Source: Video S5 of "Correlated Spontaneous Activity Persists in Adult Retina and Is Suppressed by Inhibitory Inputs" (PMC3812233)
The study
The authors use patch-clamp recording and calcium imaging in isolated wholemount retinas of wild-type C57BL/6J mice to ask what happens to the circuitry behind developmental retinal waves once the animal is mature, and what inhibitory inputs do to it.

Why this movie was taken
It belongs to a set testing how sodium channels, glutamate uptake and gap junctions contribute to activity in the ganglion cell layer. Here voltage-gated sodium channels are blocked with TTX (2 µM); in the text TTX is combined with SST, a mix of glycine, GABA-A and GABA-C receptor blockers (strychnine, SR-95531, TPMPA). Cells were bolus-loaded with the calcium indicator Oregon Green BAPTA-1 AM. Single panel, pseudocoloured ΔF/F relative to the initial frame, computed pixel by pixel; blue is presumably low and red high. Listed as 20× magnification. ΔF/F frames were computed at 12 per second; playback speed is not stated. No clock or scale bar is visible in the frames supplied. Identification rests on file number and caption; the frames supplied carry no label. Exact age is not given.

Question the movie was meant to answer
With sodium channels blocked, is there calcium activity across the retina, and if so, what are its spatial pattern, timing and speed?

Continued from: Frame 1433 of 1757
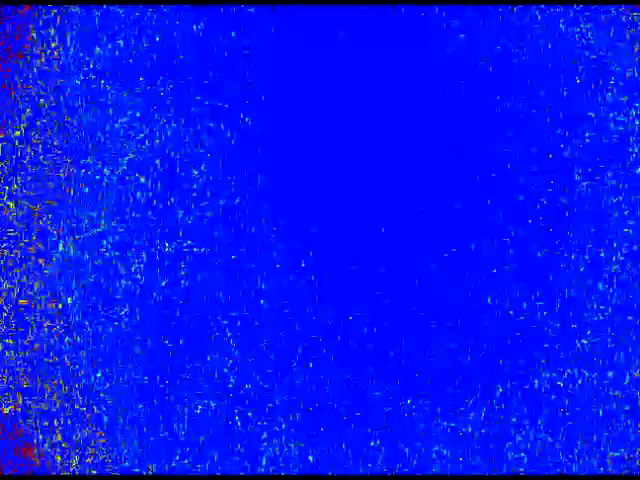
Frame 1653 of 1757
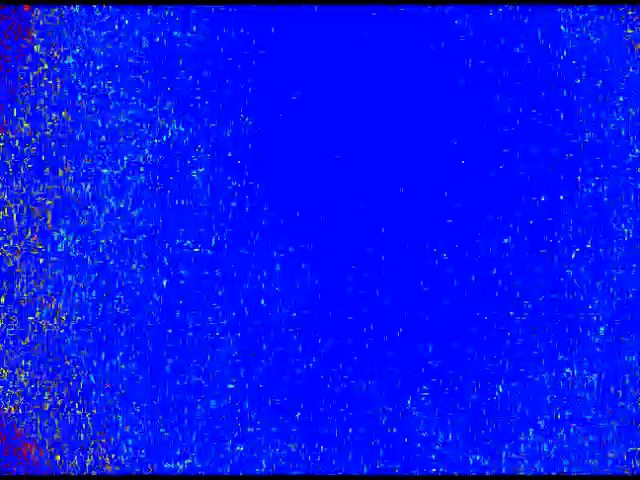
The ganglion cell layer produces a weak, local calcium rise that does not become a wave in this field. The lower corner opposite the noisiest margin begins to rise around frame 1543, is highest near 1561, and is nearly back to baseline by about 1606. Calcium spreads a short way along both adjoining edges, reaching the more distant points about a second after the corner, and no front reaches the middle of the field. Even in the corner the rise is only about a tenth as large as a full wave there. It lasts about 2.5–3 s at each point (at 12 samples per second), close to the duration in the full waves, so it probably reflects the same kind of response at lower strength.

It begins about 36 s after the last wave began, almost the same interval as the 35 s that had earlier preceded a full wave. Recovery time alone therefore does not guarantee full recruitment. Graded glutamate release may have fallen short of recruiting neighbours, or the corner may hold the edge of a wave that passed or stopped outside the field. Dye bleaching, and clipping at the scale's floor, could make the rise look smaller and narrower than it was.

By frame 1653, about 45 s after the last wave's onset, the sheet is quiet again.

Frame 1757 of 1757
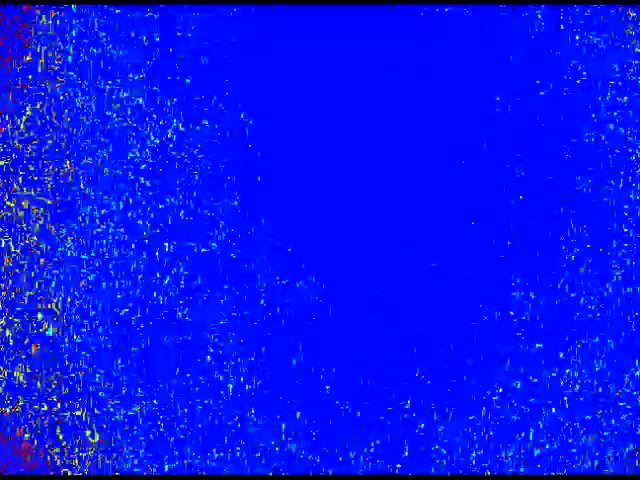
The ganglion cell layer ends the movie at rest: over the last 9 s or so (at 12 samples per second) no front enters and no region rises as a group. About 53 s have now passed since the third full wave began, slightly more than the longest earlier interval of about 50 s. With the 35 s interval, this makes a fixed pacemaker unlikely. A slow recovery may set a minimum rest after a large wave, with chance initiation deciding when, and whether, a wave reaches this field. Gradual rundown cannot be excluded, and the low, bleached signal over the central zone would hide weak activity there.

Overall, with sodium spikes blocked, the sheet produced three near-complete waves and two clear local rises in about 146 s, besides a faint one at its edge. Graded glutamate release from bipolar cells remains the likeliest carrier, but this movie alone does not separate it from gap-junction or cholinergic contributions, nor give an absolute wave speed.

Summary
Three near-complete calcium waves cross the mature ganglion cell layer with sodium spikes blocked, separated by long rests. Each region probably depolarises, opens calcium channels and helps recruit its neighbours, most plausibly through graded glutamate release from bipolar cells, with gap junctions possibly contributing. The rise stays large well behind the front and far from the entry side, which suggests local regeneration rather than passive spread from one source.

At 12 frames per second, a small travelling rise skirts one corner from about 1.5 s to 5 s. Full waves then begin at about 8, 58 and 93 s, each front crossing the field in about 2–3 s. Each region stays active for about 3 s, nearly the same on the entry and far sides, and recovers in recruitment order, with a steep fall followed by a slower tail. This fits a shut-off clock started by each region's own recruitment. A weak corner rise from about 129 s, peaking near 130 s, does not become a full wave, and the sheet ends quiet at 146 s. Slow recovery may limit initiation after a large wave, but tissue that took part in the small first rise was recruited almost fully about 7 s later. The movie does not identify the mechanism.

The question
Partly answered. Calcium activity persists under TTX and spreads as broad waves, assuming the block is complete. Frames 101–149, 697–765 and 1125–1181 show sequential recruitment and recovery; frames 405 and 1757 show rest. Full-wave onsets are about 50 and 35 s apart, with local rises near frames 34 and 1561 and a much fainter one at the field's edge near frame 361. The front crosses roughly half the field in 1.3–2 s, at a similar pace in all three waves, but without a scale bar this gives only a relative speed. All times assume one displayed frame per ΔF/F sample.

One field without its own control cannot show how TTX alters the waves, confirm SST's presence, or identify the carrier. Companion movies narrow the options: waves also run under SST without TTX, where some stop partway, while no wave appears with nifedipine or with the gap-junction blocker MFA. That points to L-type calcium channels and perhaps electrical coupling, although MFA has other targets. In larval zebrafish, glutamatergic waves also need both L-type channels and gap junctions (PMC5025778).

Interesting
1. All three full waves enter from the same side, but not at one point: the first and third from its upper corner, the second midway to low. Several nearby excitable sites, or a directional bias in the circuit, could explain this. Confidence is high for the shared side but low for the cause, with only three waves; under SST alone, in a companion movie, waves enter from different sides. Imaging a larger field and repositioning it would locate the origins.

2. In the third wave the upper far side rises only about two thirds as much as in the first two, while the lower far half loses much less. The 35 s rest may have restored excitability before full response strength in that region. Confidence is moderate to low, because bleaching and clipping at the scale's floor also shrink responses. Evoking waves at set intervals, with raw fluorescence, would test it.

3. A weak corner rise fails to fill the field about 36 s after the previous full-wave onset, although 35 s had earlier sufficed. Recruitment may depend on initiation strength as well as recovery, but an outside wave could have grazed the field. Confidence is low. Local stimulation at graded strengths and delays, with a wider view, would test it.

